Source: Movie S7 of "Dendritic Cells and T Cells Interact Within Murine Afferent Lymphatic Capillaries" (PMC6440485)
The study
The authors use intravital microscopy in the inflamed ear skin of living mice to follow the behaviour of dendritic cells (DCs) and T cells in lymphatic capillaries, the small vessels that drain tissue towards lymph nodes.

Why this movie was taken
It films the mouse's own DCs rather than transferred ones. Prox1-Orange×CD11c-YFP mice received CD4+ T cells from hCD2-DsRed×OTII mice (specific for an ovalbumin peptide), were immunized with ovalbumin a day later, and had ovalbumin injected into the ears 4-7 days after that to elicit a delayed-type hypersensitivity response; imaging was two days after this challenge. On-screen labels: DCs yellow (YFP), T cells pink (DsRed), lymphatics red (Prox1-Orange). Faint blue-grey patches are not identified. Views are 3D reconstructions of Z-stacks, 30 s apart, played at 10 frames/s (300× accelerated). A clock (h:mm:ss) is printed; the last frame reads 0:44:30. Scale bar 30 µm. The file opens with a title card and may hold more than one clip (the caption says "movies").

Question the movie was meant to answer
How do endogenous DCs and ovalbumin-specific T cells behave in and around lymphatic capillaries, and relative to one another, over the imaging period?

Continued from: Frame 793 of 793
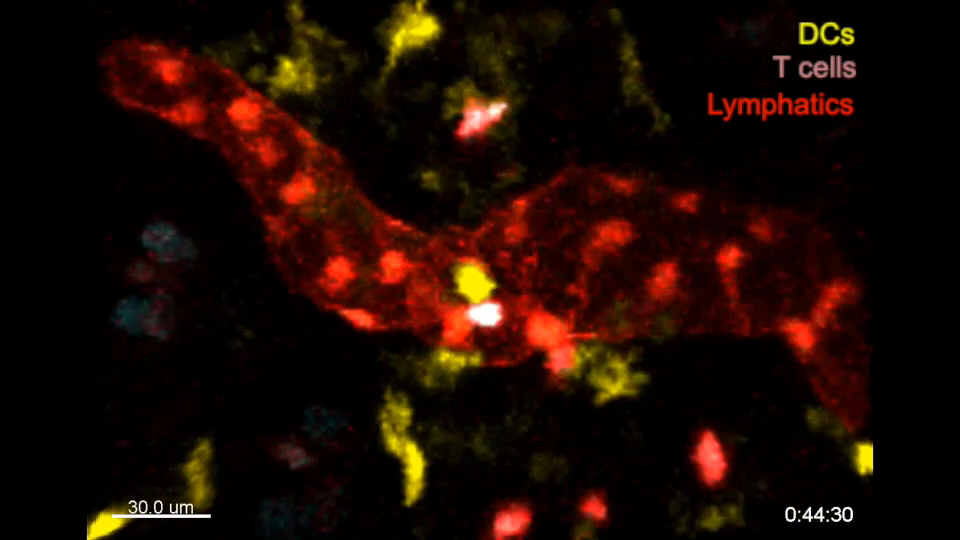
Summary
Lymphatic capillaries drain inflamed skin, and leukocytes leaving through them must crawl until flow in collectors carries them. In this ear, both CD11c-YFP DCs and OTII T cells lie within the Prox1-Orange outline, where they meet and re-meet, while T cells also cross the outline in both directions.

In the first vessel, the lower DC reaches a T cell by about 2:00 and keeps it mostly 7-12 µm away, centre to centre, until 44:30, apart from a short gap around 9:30. The T cell changes sides, and a second joins by about 32:30. The upper DC makes serial contacts, staying against one T cell from 24:00 to 31:30, parting, then reversing, sliding across it and lying between two by 39:30. Opposing, reversible DC movements favour crawling over flow. One T cell appears to enter at 4:30-5:30, and two appear to leave, at about 11:30 and 27:30.

In the second vessel, a T cell pauses until 4:00, crawls by 6:30 and arrests again by 13:30. A DC leaves the side wall at about 17:30 and reaches it by 22:00. The pair stays associated, loosening from 38:00 and parting most at 42:00, and is together at 44:30. Around them, a T cell squeezes in at 6:00-6:30 and is back outside by 13:30, and at least two others cross the margin.

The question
The movie answers partly. It clearly shows endogenous DCs and OTII T cells crawling slowly and associating for tens of minutes within the capillary outline. Frames 177-405 show one lasting pair and one DC with serial partners; frames 657-793 show a DC-T cell pair that separates and reunites. Frames 77 and 505 show earlier states without established partners.

It also shows that residence in the capillary is not one-way for T cells: frames 195-213 and 293-309 show outward crossings, frames 161-171 and 495-507 inward ones.

Antigen recognition is not shown: there is no non-specific T cell control or signalling reporter, and only three DCs were followed closely. Projections do not prove luminal position, although hourglass and tailed shapes at the wall support true crossing. Entry of the labelled "entering" DC remains unresolved.

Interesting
First, the T cell in the second vessel arrests before its DC arrives (frames 607-705). Endothelial adhesion or earlier antigen contact, perhaps with a dim YFP cell nearby, might hold it where DCs pass. The order is fairly certain, the cause is not. Blocking ICAM-1/LFA-1 or MHC class II, with a calcium reporter in the T cells, would separate these explanations.

Second, T cells move around DCs, part and return (frames 195, 375 and 793), suggesting kinapse-like scanning rather than fixed synapses. I am moderately confident of the pattern, less of its meaning. Co-transferring differently labelled non-specific T cells and comparing contact times would test antigen dependence against confinement.

Third, T cells seem to pass the capillary wall both ways, one going in and out within about seven minutes (frames 501-607), and one left after parting from a DC-T cell cluster (frames 191-213). Capillaries may therefore be a place T cells visit and sample, not only an exit. Confidence in two-way traffic is moderate, supported by a companion movie of this study captioned as T cells exiting; whether a DC encounter influences departure is a guess. Faster, finer Z-stacks with VE-cadherin or basement-membrane labelling, and single-cell photoconversion, would confirm the crossings and show what triggers them.

